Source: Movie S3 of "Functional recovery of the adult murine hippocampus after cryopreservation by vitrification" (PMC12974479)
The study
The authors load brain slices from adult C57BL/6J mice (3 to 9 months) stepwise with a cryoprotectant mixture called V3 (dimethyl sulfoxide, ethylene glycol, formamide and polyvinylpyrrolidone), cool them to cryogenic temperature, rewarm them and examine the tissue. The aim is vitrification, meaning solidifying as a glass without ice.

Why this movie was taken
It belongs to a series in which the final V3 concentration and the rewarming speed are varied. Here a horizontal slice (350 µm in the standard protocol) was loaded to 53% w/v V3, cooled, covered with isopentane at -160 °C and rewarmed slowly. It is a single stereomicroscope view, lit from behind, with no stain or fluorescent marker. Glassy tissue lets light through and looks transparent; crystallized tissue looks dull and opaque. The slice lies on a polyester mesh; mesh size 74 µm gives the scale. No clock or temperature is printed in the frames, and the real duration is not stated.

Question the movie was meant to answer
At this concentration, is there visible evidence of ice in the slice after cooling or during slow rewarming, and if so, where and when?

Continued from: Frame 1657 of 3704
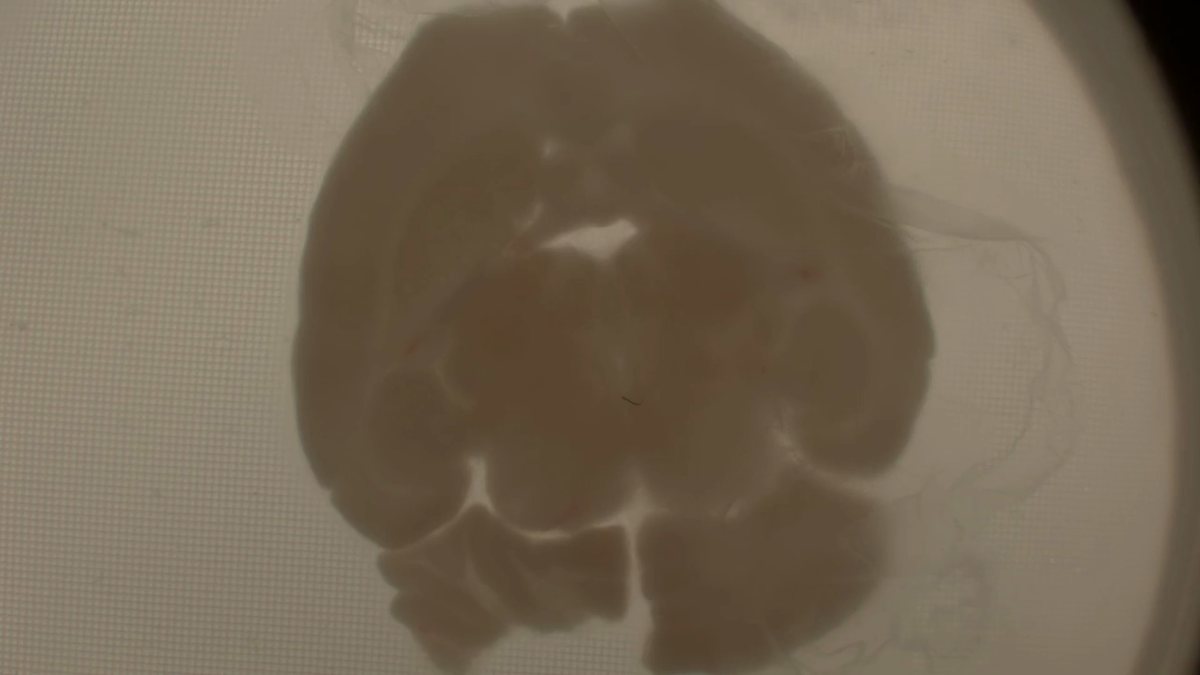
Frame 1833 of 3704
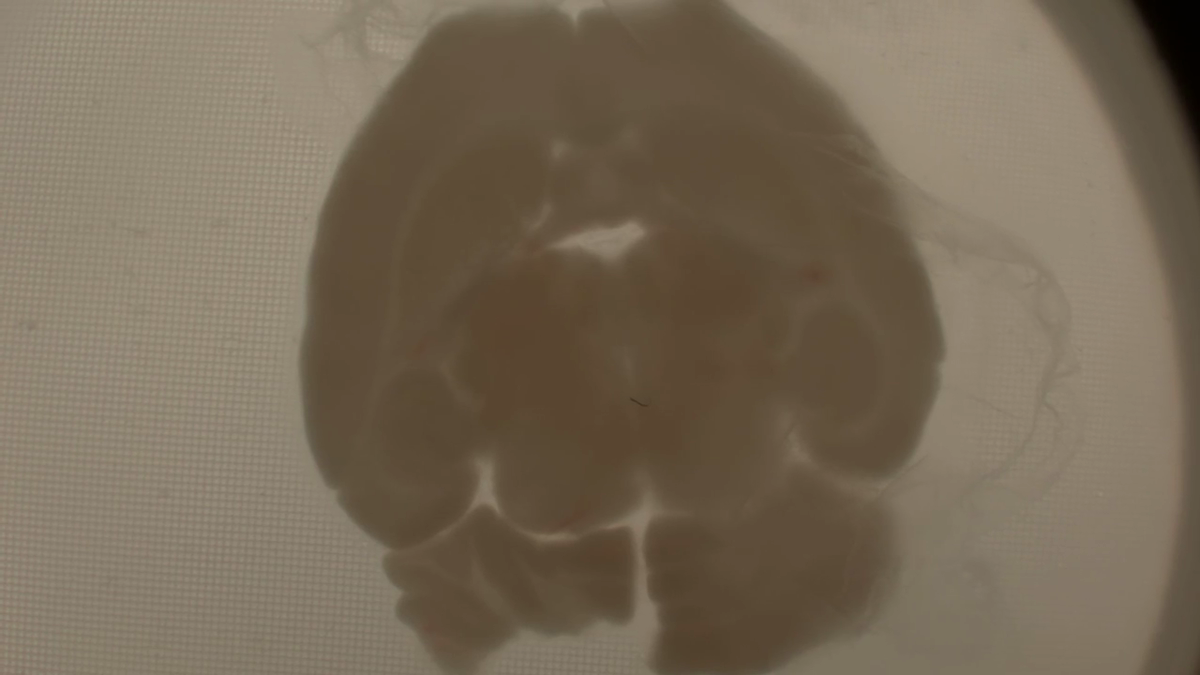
The slice appears to have reached a near-plateau in its crystallized state: ice probably still fills the grey matter, and no region regains transparency. Cortex and both hippocampi remain dull, while the pale tracts bordering them become slightly easier to trace on both sides. That supports ice-laden grey matter scattering more than neighbouring tracts, though a thinning surface film could also sharpen them. Thalamus stays darker than cortex despite its many myelinated fibres, so water content alone does not explain the pattern.

The surrounding material is more mobile than the tissue. The sheet beside the lateral cortex slowly refolds, its wrinkles near the cerebellum fade, and a second wispy sheet extends from the frontal edge of the opposite hemisphere. Softened V3, which should not mix with nonpolar isopentane, would behave this way on warming. The sheet had therefore not settled, as I said. Tissue ice could persist while this liquid moves, because melting requires further warming.

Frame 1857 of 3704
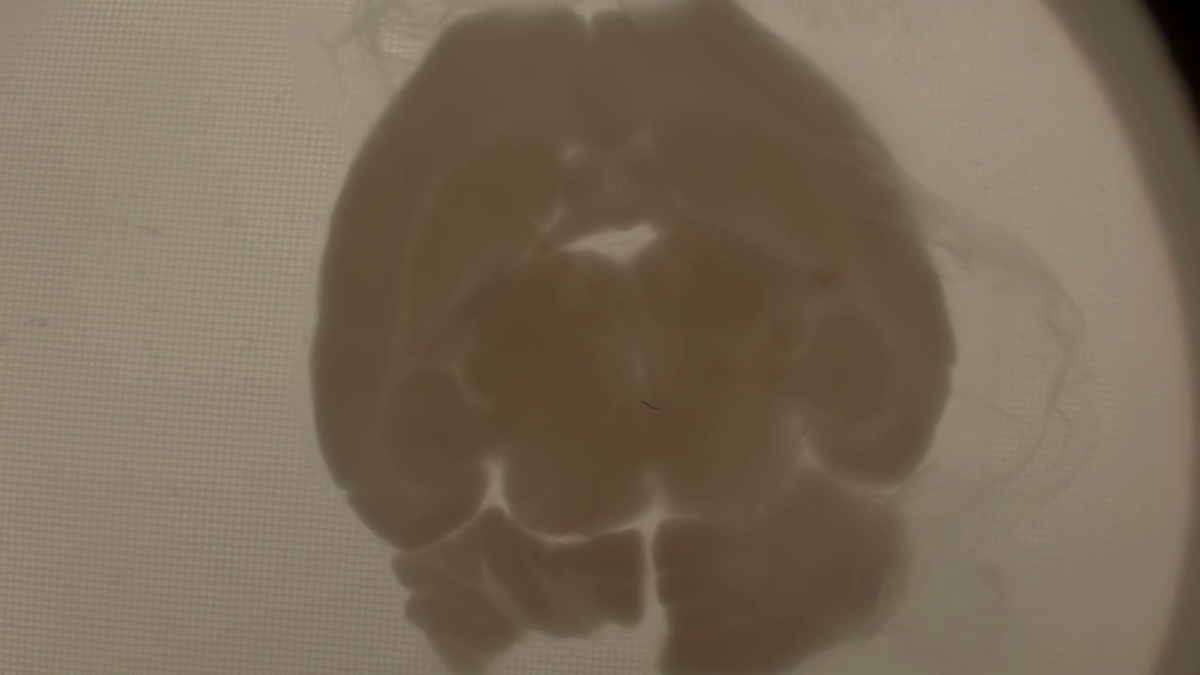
The slice shows no clear change of state over this short interval: ice probably persists in its grey matter, and no region clears as melting would require. Cortex and both hippocampi stay dull, with the pale tracts still bordering them. The tissue looks marginally paler, but the change is slight and uniform, so I would not count it as melting. Slice, mesh and ring shift together while the gaps between brain pieces keep their shapes, so this is movement of the whole mount.

The sheets beside the lateral cortex and at the frontal edge mostly travel with the slice, keeping their main creases while flexing slightly. I was too confident in calling them softened V3: a free liquid in isopentane should lose sharp folds as interfacial tension rounds it up. A very viscous, polymer-rich V3 skin is still possible, as is loosened pia from the cortical surface; nothing here separates the two.

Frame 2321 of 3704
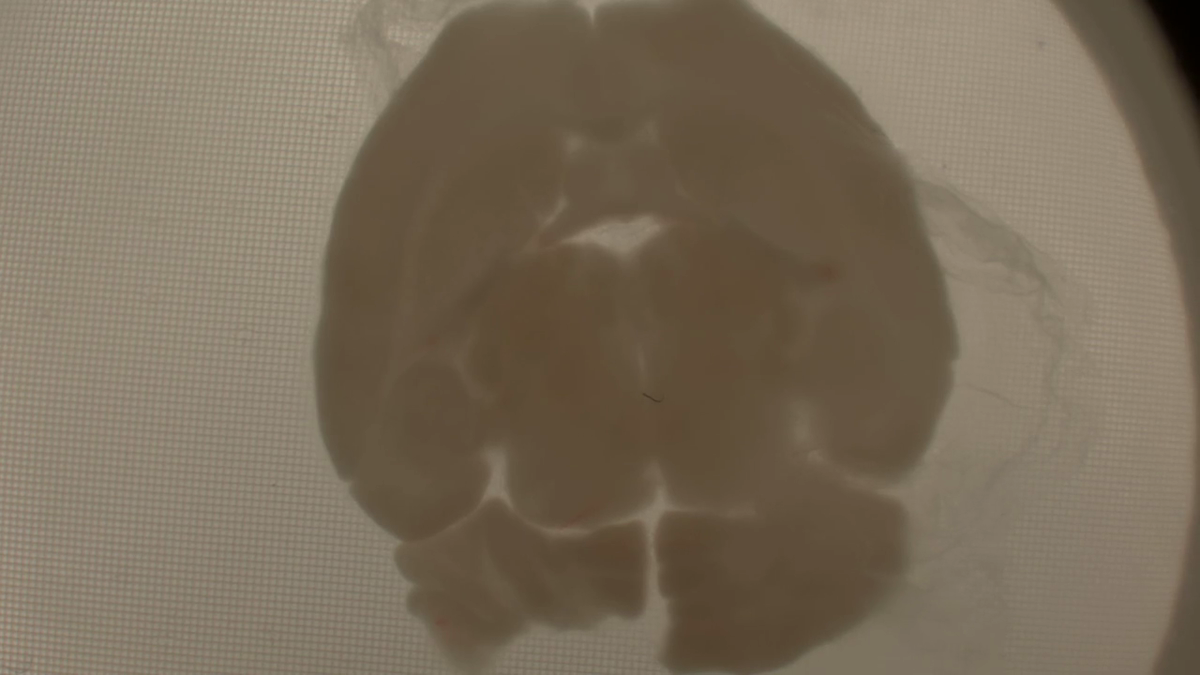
The slice stays on its opaque plateau, with only a slight hint that its ice is coarsening or starting to melt. Both hippocampi and the thalamus gain 2 to 3% of the bare-mesh light, so the dark oval of each hippocampus fades into its surroundings and the thalamus moves closer to cortex. The dull cortex and the cerebellum barely change, however, and the once-translucent cortex still darkens slightly, from about 63% to 60%. General melting should lighten all of them, so melting is not shown. Small crystals dissolving while larger ones grow could lower scattering in some regions first; a changing film above the slice is as good an explanation.

The tract beneath the cortex stays pale. A narrow band between thalamus and striatum, probably fimbria or internal capsule, is darker than its surroundings, but it was already dark in the dull hemisphere when first seen. Tracts therefore differ, perhaps in fibre orientation, water content or V3 loading.

Outside, the mesh sharpens from the periphery inward and the cerebellar margin clears, so the refractive layer is probably thinning. The lateral sheet gathers into denser folds without rounding into droplets. A stiff, polymer-rich V3 skin or loosened pia would both do this; sheets also form beside the companion slice loaded at 54%, so they are not an accident of this slice.

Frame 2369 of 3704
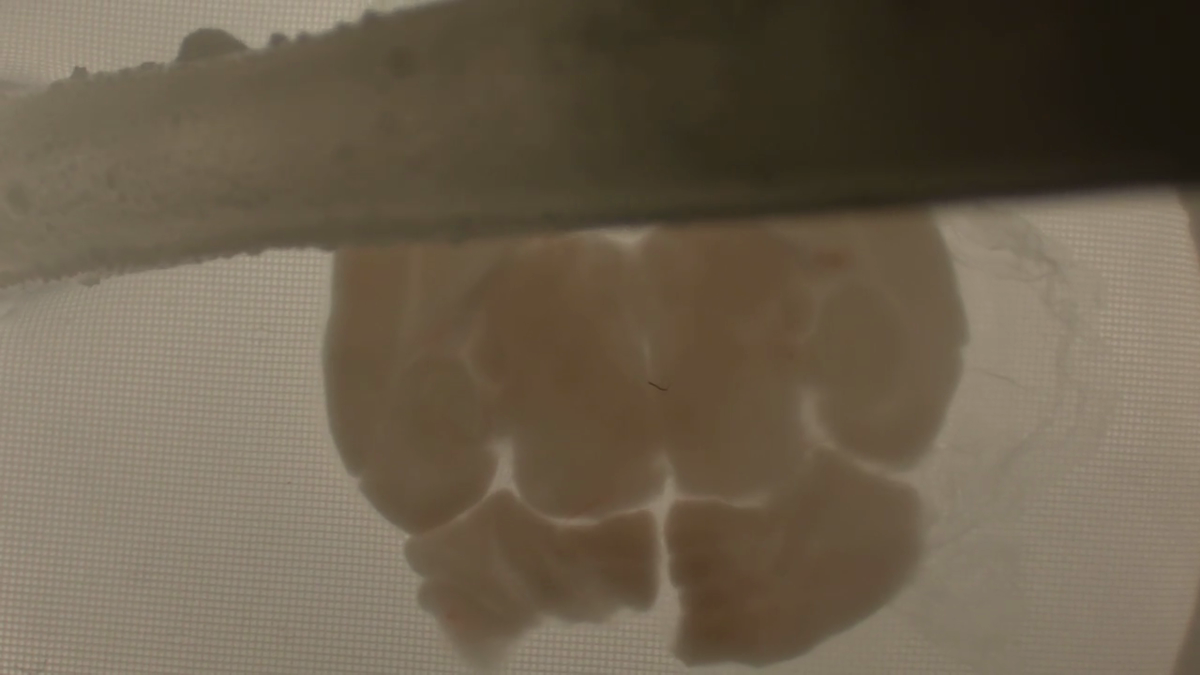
The slice has probably not changed its ice content here. It regains internal contrast quickly, just as a frosted object crosses the frontal tissue, and several regions sharpen together. The hippocampus on the once-translucent side becomes a readable dark oval with a pale tract around it, both cerebellar pieces show darker bands, probably folia, and their clefts with cortex and midbrain clear. A change in exposure or in the liquid above the slice explains this more simply than ice regrowing everywhere at once. The tissue also looks somewhat brighter, but this tracks the object's arrival and none of it turns transparent, so I would not call it melting.

The faded hippocampal contrast could therefore have been at least partly optical. The object is a frosted, translucent tube, like the one that brought the first liquid, and is probably adding more cold isopentane. I see no stream of liquid to confirm that; if so, rewarming would pause. The lateral sheet keeps its creases and attachment.

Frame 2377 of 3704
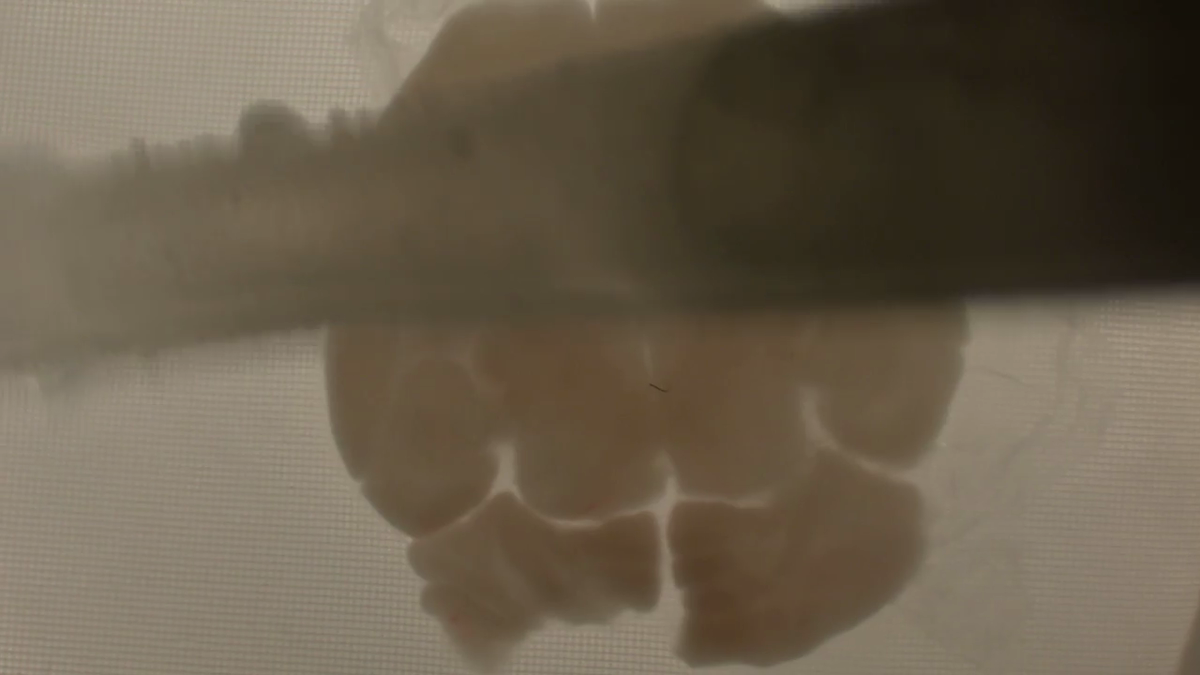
The slice keeps its state: there is no sign of ice spreading or melting, and over so few frames slow rewarming would be expected to change little. The frosted object sweeps backward from the frontal tissue over the cortex and both hippocampi, so their new darkness is blocked light. Where tissue stays exposed, the opposite hippocampus keeps its oval and pale border, and both cerebellar pieces keep their darker bands. The regained contrast has therefore outlasted the object's first position, but that alone cannot separate better optics from a real change in ice.

The frontal cortex, uncovered again, is smooth and paler than the cerebellum on both sides of the midline. It is not clear enough to call melted, and thinner tissue or glare could contribute. The pieces and the lateral sheet hold their places as the object passes, so it is probably above the mount rather than pushing on it.

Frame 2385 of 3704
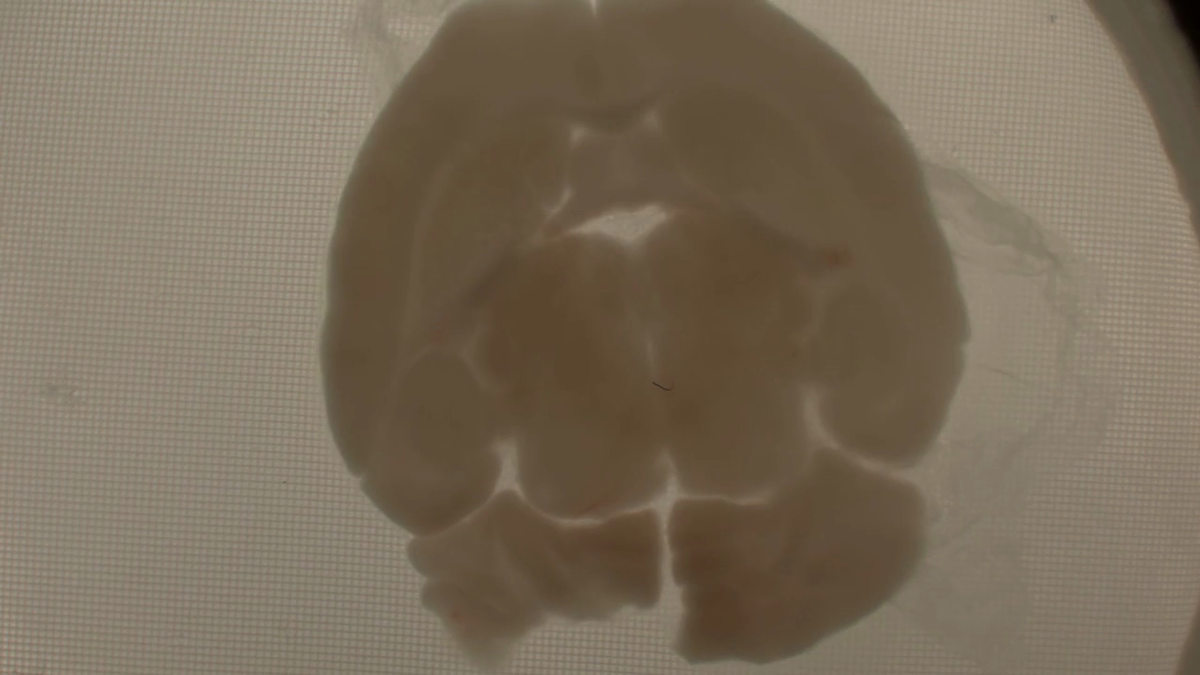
The slice is still in its opaque, probably ice-bearing state. With the frosted object gone, cortex, striatum, thalamus and both hippocampi are all exposed and dull, and none shows a clearing patch or an advancing front. The object leaves within a few frames, by quick withdrawal or a cut, and the mount returns to its former position.

The dark hippocampal ovals and their pale borders remain without the object, so its shadow or a camera response to it did not create that contrast. The frontal cortex now matches the cortex behind it, so the paleness I noted there was probably glare. Compared with just before the object arrived, most regions pass slightly less of the bare-mesh light: about 2% less in the hippocampi and 4% less in the darker cerebellar piece. Fresh cold isopentane could have re-cooled the tissue and let a little ice return, but a deeper or flatter liquid layer could have the same effect.

The narrow bands between thalamus and striatum, probably fimbria or internal capsule, remain darker than their surroundings while the tract beneath the cortex is paler. Melting remains unshown.

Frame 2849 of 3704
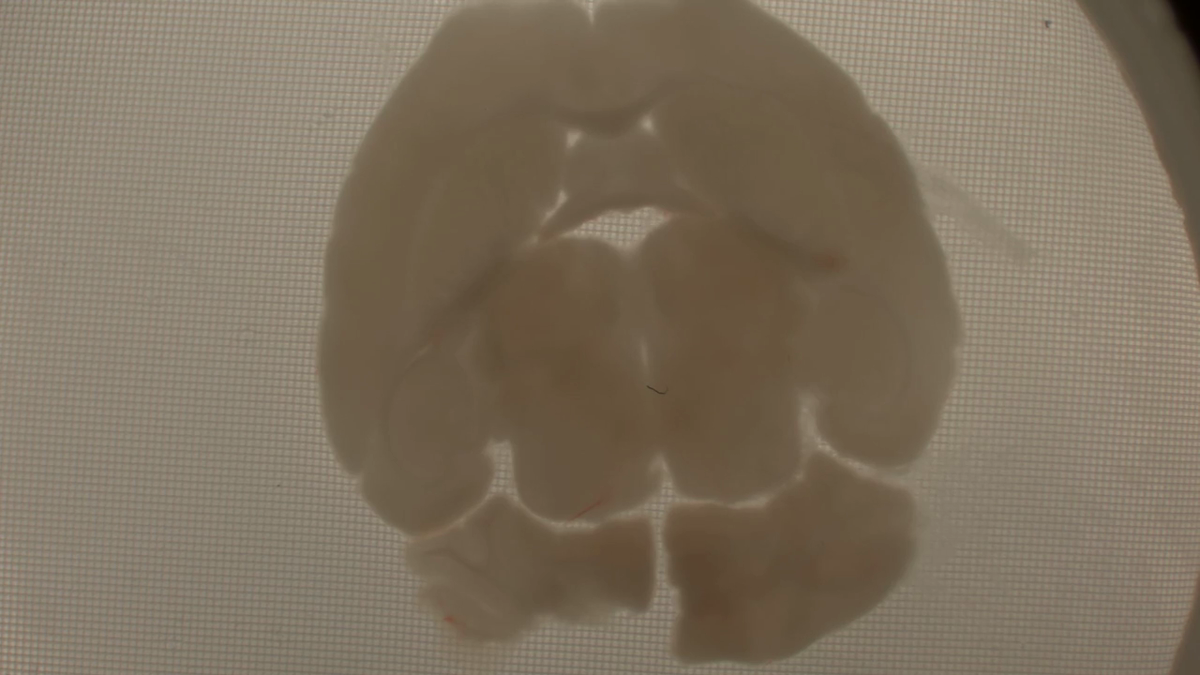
The slice has begun to melt: it lets more light through while the bare mesh away from it does not brighten, so ice crystals that scattered light are most likely shrinking as warming continues. Little changes until about frame 2500; then the lateral cortex rises from about 58% to 67% of the bare-mesh light, the frontal cortex from about 58% to 70% and the hippocampi from about 55% to 65%. The paler cerebellar piece leads, its lateral part passing half of its rise before the interval ends. The thalamus and the other cerebellar piece also lighten, but by less, so they remain the darkest tissue.

Anatomy is returning too. The tract beneath the cortex fades as a pale band, while a dark band, probably corpus callosum, emerges behind the frontal cortex. The hippocampal ovals give way to fine curved layers, and the paler cerebellar piece shows a dark folded band. Myelin would again be the main scatterer if grey matter were losing ice. The mesh also sharpens near the slice, so a thinning film may contribute, and the tissue is not yet transparent.

The outer sheets shrink until one short streak remains. Membrane should not dissolve, though it could have folded away; a dwindling V3-rich or icy film fits better than pia.

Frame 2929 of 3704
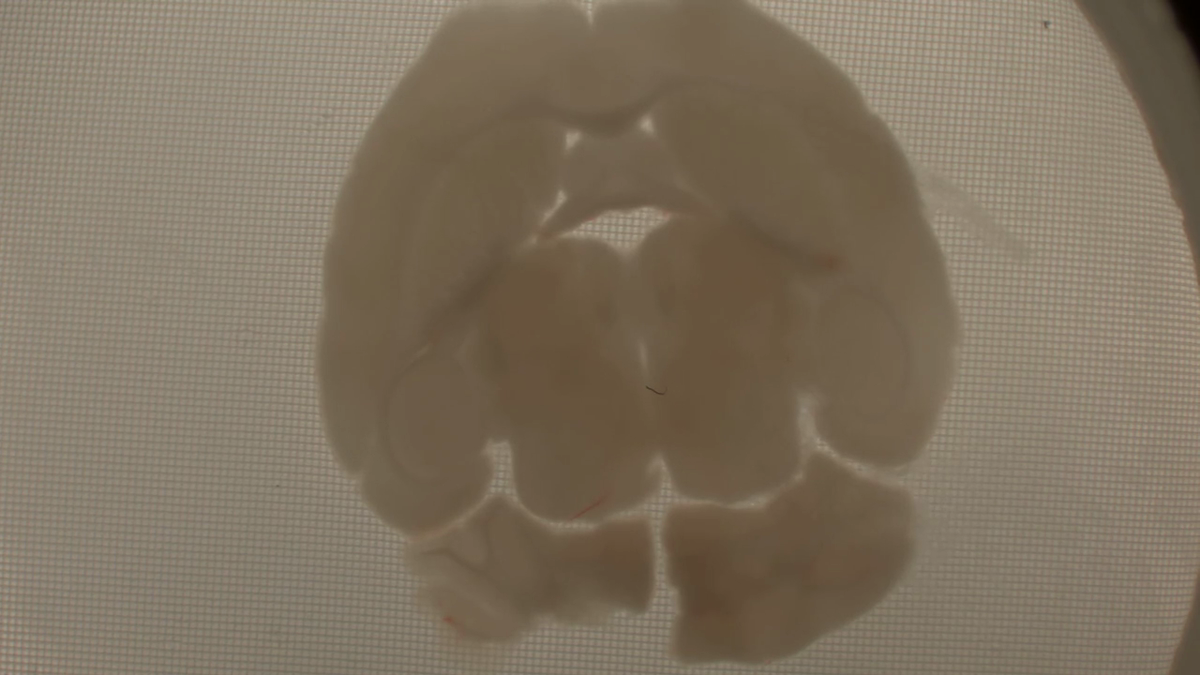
The slice is probably still melting slowly: as ice-laden grey matter scatters less, myelin again becomes the main source of contrast. The dark band of corpus callosum can now be followed farther around the striatum on both sides, so striatum separates from cortex. A thin curved dark line, probably a fibre layer, sharpens around each hippocampus, and the folded white matter of the paler cerebellar piece darkens. Short dark streaks, perhaps small tracts, emerge in the thalamus, which had lagged.

These changes build gradually in both hemispheres while the mesh and the fibre over the midline look much the same, so a thinning film or refocusing is a weaker explanation than before. They also restore the dark-tract pattern seen when the lateral cortex was translucent. Overall brightness hardly rises, however, and no mesh shows through the tissue. Enough ice probably remains to keep the slice dull, especially in thalamus and the darker cerebellar piece, although myelin or tissue thickness could contribute there.

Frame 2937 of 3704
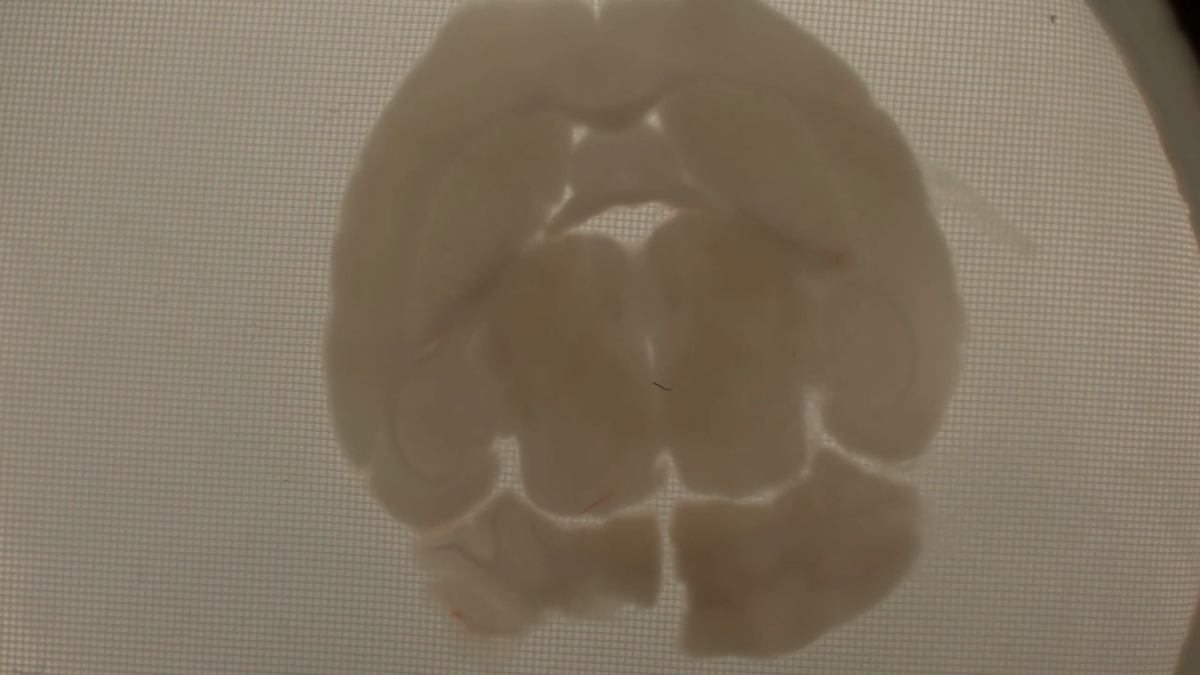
The slice shows no clear further melting over these few frames and probably still holds ice, most plausibly in the thalamus and the darker cerebellar piece, which stay dullest. Cortex and both hippocampi look marginally paler, and thalamus stands out slightly more against them. That is the direction expected if grey matter with less ice clears first, but the step is small and comes as the whole mount shifts, so a change in light or focus could explain it. The dark corpus callosum, the curved hippocampal fibre layers and the cerebellar white matter all persist, so myelin still supplies the contrast, and no mesh shows through the tissue.

Brain pieces, mesh and ring move together and the gaps keep their shapes, so the tissue is neither swelling nor slumping. The streak beside the lateral cortex travels with them and looks a little fainter; it is probably a residual film stuck to slice or mesh, though loosened pia remains possible.

